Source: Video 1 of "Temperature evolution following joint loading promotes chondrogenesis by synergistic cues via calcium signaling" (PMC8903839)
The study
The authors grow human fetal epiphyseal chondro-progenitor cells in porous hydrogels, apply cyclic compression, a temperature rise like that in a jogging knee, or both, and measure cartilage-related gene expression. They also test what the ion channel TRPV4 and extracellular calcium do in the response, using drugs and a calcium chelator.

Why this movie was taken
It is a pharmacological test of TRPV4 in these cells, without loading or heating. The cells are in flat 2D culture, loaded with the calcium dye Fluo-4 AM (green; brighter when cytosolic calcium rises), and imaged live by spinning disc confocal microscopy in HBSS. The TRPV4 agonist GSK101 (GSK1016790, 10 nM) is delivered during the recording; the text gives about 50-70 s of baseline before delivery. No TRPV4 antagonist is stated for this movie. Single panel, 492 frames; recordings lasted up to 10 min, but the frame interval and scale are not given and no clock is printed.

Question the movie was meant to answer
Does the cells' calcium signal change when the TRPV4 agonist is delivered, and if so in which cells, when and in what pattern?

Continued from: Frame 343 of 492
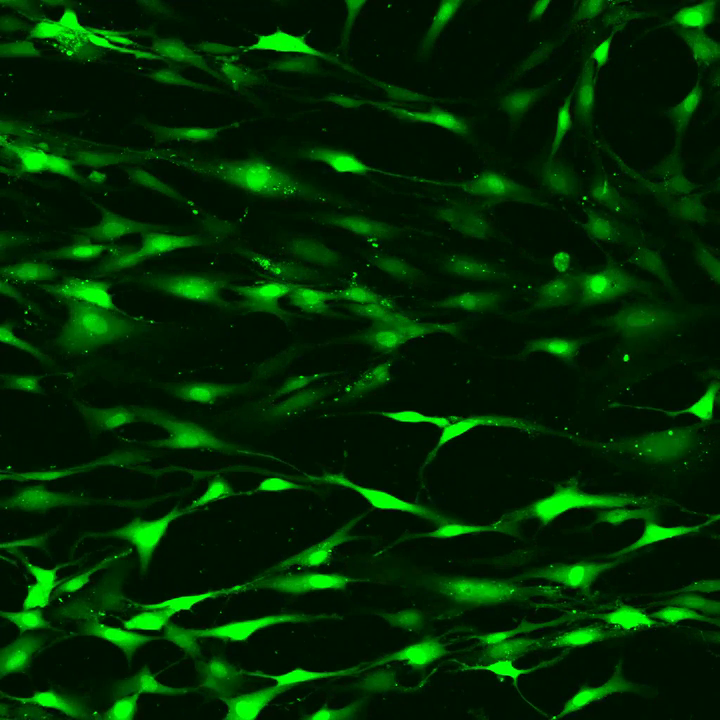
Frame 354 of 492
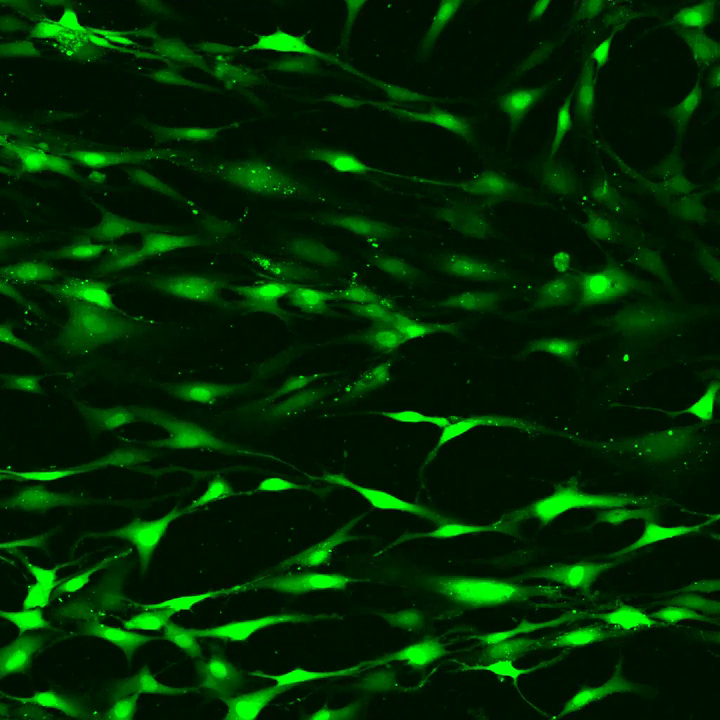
Calcium signals in these chondro-progenitors keep repeating in cells that had fired before: the broad lower centre-right cell, which had been clearing its load, climbs again from about frame 344 to a high plateau by 350. The upper-left spindle cell that rose near 291 and had cleared by 343 is up again at 349-354, and the member of the central pair that had dimmed since about 326 refires at 352-354. Renewed firing fits stores refilled by SERCA discharging again while TRPV4 entry persists, though pulsed entry could do the same.

Broad, flat cells elsewhere are clearing. The granular upper-left cell that rose around 326 loses its nuclear Fluo-4 peak between about 340 and 354, and the flat left-centre cell fades over a similar period, so its repeat transient was short. The granular cell touching it eases only slowly and stays bright, so any gap-junction or ATP link does not hold their calcium levels together.

New recruitment is now the smaller part: an upper-right cell climbs from about 344, and several lower-left cells brighten. Compact lower-half cells mostly hold their plateaus.

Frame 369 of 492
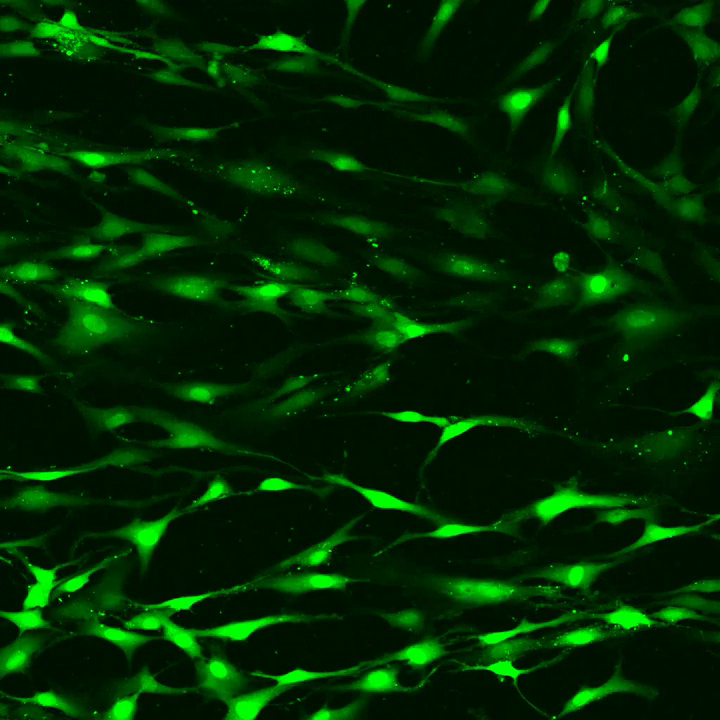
Flat chondro-progenitors are now cycling calcium repeatedly. The flat left-centre cell is low at frame 357, surges by 359, peaks near 361, then eases through 369, its third strong rise after those near 288 and 336. This fast rise and slower fall fits regenerative store release followed by pumping. The shorter second gap could mean that TRPV4 entry is refilling stores and sensitising IP3 receptors, though two gaps cannot establish a trend. Its touching neighbour above stays bright without a matching jump, again arguing against tight coupling.

The broad right-centre cell also fires again, by about 361, with Fluo-4 strongest over its nucleus; after rises near 239, 284 and 325 its gaps are about 45, 41 and 35 frames, so it cycles on its own, slower schedule. Far below, a lower-centre cell that had fired several times since 234 and then gone quiet refires at 365-369. Meanwhile the broad lower centre-right cell loses its renewed plateau, and an upper-left-edge cell, a compact cell in the central cluster and several upper cells clear calcium. Many compact lower-half cells remain high, so plateaus and repeated transients still coexist, probably reflecting each cell's balance of entry, release and extrusion.

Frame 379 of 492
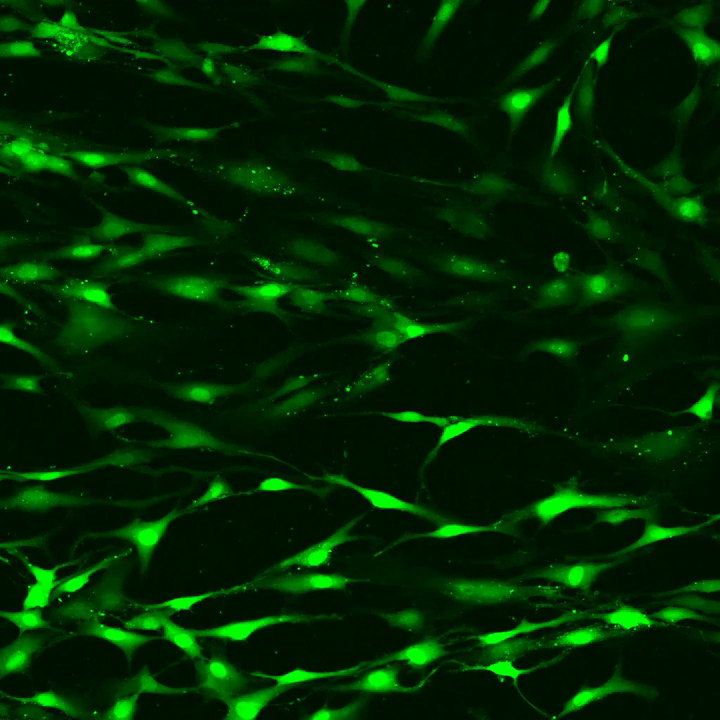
A touching group of chondro-progenitors at the upper-left edge raises calcium again, in sequence. A cell at its left surges at 373-375, and the central spread cell, which last fired near 306 and had cleared by 369, climbs more slowly over about 375-386 with its adjoining cell. The upper member, which led the first episode, stays dim. A new starting cell with neighbours following makes local gap-junction or ATP signalling plausible, with no fixed pacemaker in the group. A spindle cell just below rises over the same few frames, while the already bright spindle cell adjoining the knot only eases, so any coupling is selective.

Two cells well away on the right edge also gain, consistent with separate firing under persistent TRPV4 entry. Meanwhile the flat left-centre cell ends its third transient: its nuclear Fluo-4 peak largely merges with the cytoplasm by about 376, giving a fall much slower than its rise, as expected when pumps clear a released load. The broad right-centre cell likewise fades. Most compact lower-half cells keep their plateaus, so probably their entry still balances extrusion.

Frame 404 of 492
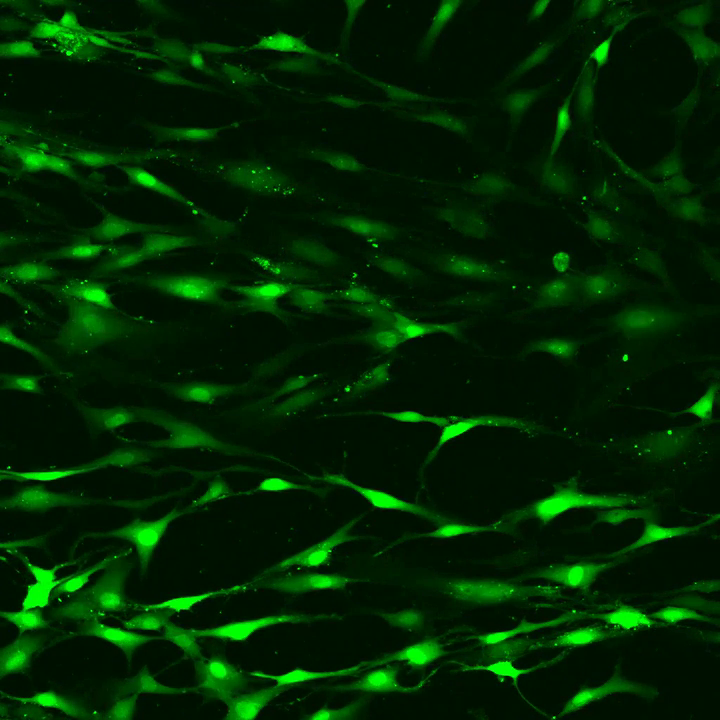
The flat left-centre chondro-progenitor fires a fourth time while the culture around it begins to lose calcium signal. It is low at frame 379, surges by 383 with Fluo-4 strongest over the nucleus, peaks near 387, then declines through 404. Rises near 288, 336, 358 and 381 give gaps of about 48, 22 and 23 frames; if the recording lasted at most 10 min, the recent interval is under about 30 s. Two similar gaps fit a store-release cycle timed by IP3-receptor recovery and SERCA refilling, with TRPV4 entry probably supplying calcium, but are too few to prove a regular rhythm. The touching cell above again does not follow, so the pacemaker is probably cell-intrinsic.

The first cell to rise in the upper-left knot clears by 404, while its central neighbour eases only partly and the spindle cell below gains and stays bright, showing that their calcium levels can separate. A broad lower-left cell is newly raised by 404. More widely, over half of the cells have lost more than a tenth of their signal since about frame 354, most clearly in the upper right, whereas most compact lower-half cells remain high. Pumping, channel inactivation or store run-down could cause this; because cells that never fired abruptly dim too, dye loss may contribute.

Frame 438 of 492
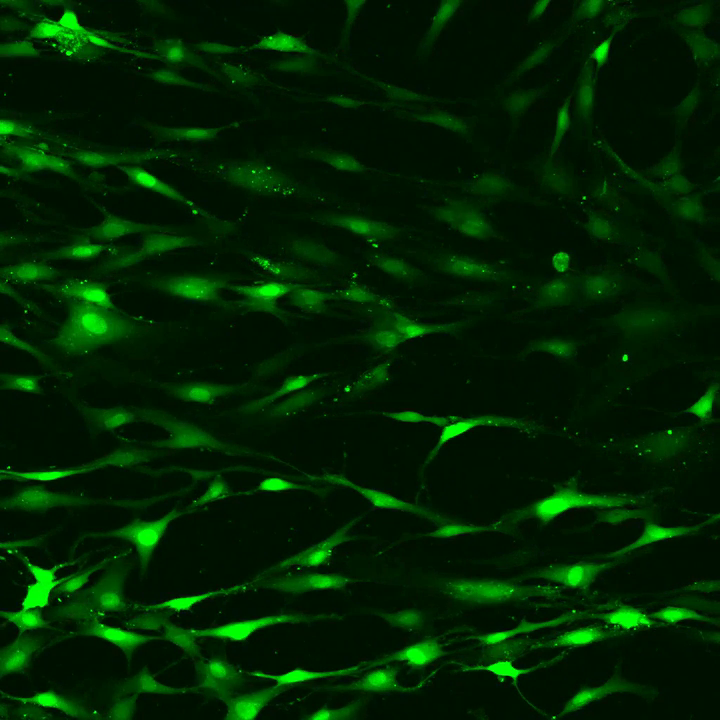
The flat left-centre chondro-progenitor fires again after a long pause, so its calcium cycle is irregular. Its calcium stays low through frame 424, shows a slight lift by 427, then surges by 432 and is highest at about 438, with Fluo-4 strongest over the nucleus. The gap from the rise near 381 is roughly 50 frames, about twice the previous two. Slower store refilling, weaker TRPV4 entry or chance in IP3-receptor triggering could all delay a release. The touching cell above again does not follow.

Far away, a broad cell just right of centre rises from about 408, peaks near 425 and is already fading by 438, and the upper cell of the left-edge knot, silent in its last episode, climbs after 414, again favouring separate thresholds. Such rises are now the exception: nearly half of the cells lose more than a tenth of their signal over this interval and fewer than one in ten gain that much. The right-centre cell clears its latest pulse, and a lower-centre spindle cell falls from the plateau it had held since about 256. Many compact lower-half cells still hold theirs, but the population as a whole is declining, through clearance, dye loss or both.

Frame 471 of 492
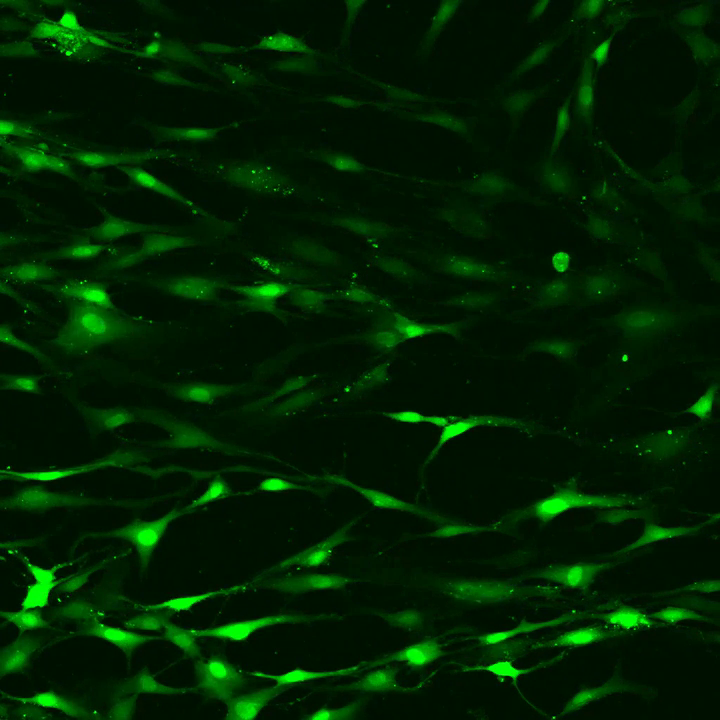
The flat left-centre chondro-progenitor releases calcium again before it has cleared the previous load, so its long pause did not end its cycling. Its nuclear Fluo-4 signal dips only partly, from 438 to a shallow trough near 455, rebounds by 460-463 and eases again by 471. The gap of roughly 28 frames from the rise near 431 is close to the earlier 22-23, so the 50-frame pause may have been a missed or failed release within an otherwise recurrent store cycle. The bright cell touching it above again shows no matching cycle.

Elsewhere clearance dominates. A broad lower-left cell loses almost all its signal between 438 and about 455, and the broad cell just right of centre that peaked near 425 has also cleared. A small cell beside the lower-left gap gains in steps to about 463, and the broad right-centre cell is slightly raised again. Only about half of the compact lower-half cells still hold close to their plateaus, and half of all cells are now well below their first-frame brightness, most clearly in the upper right. Entry balanced by extrusion may sustain the remaining plateaus; the fall elsewhere could mix channel inactivation, store depletion and dye loss.

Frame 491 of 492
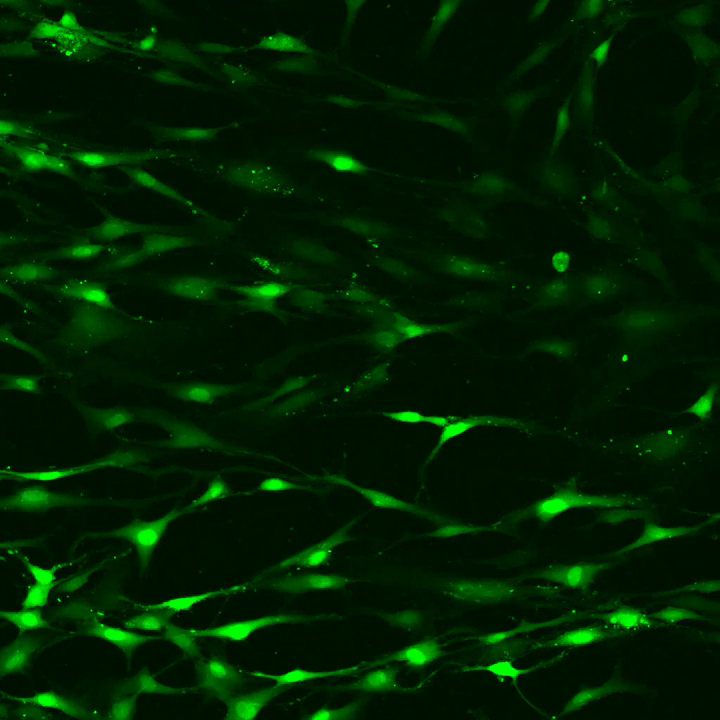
The chondro-progenitors end the recording with calcium signal falling across much of the culture, although single cells still fire. The flat left-centre cell finishes the transient that began near 460: its nuclear Fluo-4 peak fades through 478, is almost lost by 481 and does not return by 491, while its touching neighbour stays bright. That slow fall again fits pumping after a released load.

A spindle cell in the upper centre, which had held high calcium until about 365 and given two small pulses since 457, fires again: it is still modest at 486, surges by 488 and holds at 491, so release can still ignite abruptly this late. Two small lower-left cells also gain, while a bright branched cell beside them and a long upper-right cell lose calcium. About half of the compact lower-half cells stay close to their plateaus.

Overall, sparse early activity gave way, from about frame 230, to widespread, staggered rises, with plateaus in some cells and repeated transients in others; after about 360 the population declined until half of its cells were more than a fifth below their starting brightness, mainly in the upper half. The rises fit GSK101 opening TRPV4, with store release probably shaping the transients. The decline fits clearance and channel inactivation, but a fall below baseline, also seen in cells that never fired abruptly, suggests that dye loss contributes.

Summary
These chondro-progenitors normally keep cytosolic calcium low with pumps and exchangers; opening TRPV4 should let calcium in, and store release can amplify it. Up to about frame 228, calcium changed slowly and unevenly: about a fifth of the cells drifted more than 30% up, mostly on the left, and single cells such as the stellate one beside the lower-left gap rose and faded, but abrupt rises were rare. From frames 228-234, several lower-right cells surged, followed by more on the right by 248. Recruitment reached the centre by 264, the left-centre by 270-291 and parts of the upper left by 291-308, one cell or small group at a time. In all, about two-thirds of the cells (81 of 123 measured) rose abruptly, and roughly a third did so more than once. Many compact lower-half cells held raised calcium, while broad, flat cells more often rose abruptly, cleared slowly and fired again. Population signal peaked around 310, then fell from about 360; by 491 half of the cells were more than a fifth below their starting level, though some lower-left cells stayed high. Cells that never fired abruptly dimmed too, so this late fall probably mixes calcium clearance with dye loss. The frame interval is unknown; if the recording lasted at most 10 min, the first clustered rises fall no later than about 285 s.

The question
The movie answers most of this. Calcium signalling clearly changes: slow, unshared drift before frame 228 gives way to abrupt grouped rises and then wide recruitment, densest at about 280-310. Responders include compact and flat cells in all regions, but not every cell, and the pattern is staggered, with plateaus and repeated transients instead of one synchronous peak or continuous wave. Frames 187, 264 and 311 show the contrast best; 491 shows the later decline. The exact delay after GSK101 cannot be settled, because neither delivery nor frame interval is marked. Attribution to TRPV4 is supported by the paper's companion recording with the antagonist GSK205: by the same count, only 3 of 107 cells rose abruptly. GSK205 also attenuates the GSK101 calcium response in stem-cell-derived chondrocytes (PMC9949800). It is still one field per condition, and neither recording is a vehicle or calcium-free control.

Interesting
1. Some flat cells fire repeatedly, each on its own schedule. The flat left-centre cell rises near frames 288, 336, 358, 381, 431 and 460, irregularly; the broad right-centre cell rises near 239, 284, 325, 360 and 402, every 35-45 frames; a right-edge cell pulses about every 13-20 frames between 247 and 320. This could be a cell-intrinsic store-release cycle fed by TRPV4 entry; in endothelium, GSK101-evoked waves stop when stores are emptied or IP3 receptors blocked (PMC6692577). I am confident of the repetition, less so of the mechanism here. Blocking SERCA or IP3 receptors, or removing external calcium during agonist, would separate release from entry.

2. Touching cells at the upper-left edge rise in quick sequence around 303-308 and again around 373-386, but a different cell leads each time and the first leader is silent in the second episode. Local gap-junction or ATP coupling is possible, with moderate to low confidence, since shared agonist could also explain it. Gap-junction blockers, apyrase or dye transfer would test this.

3. Compact cells tend to hold plateaus, whereas broad, flat cells tend to show transients. Shape or differentiation state might set TRPV4 level or clearance capacity. Confidence is low, because many compact cells reach the display ceiling, which would hide their fluctuations. Ratiometric calcium imaging followed by TRPV4 staining of the same cells, or micropatterned cell shapes, would test it.

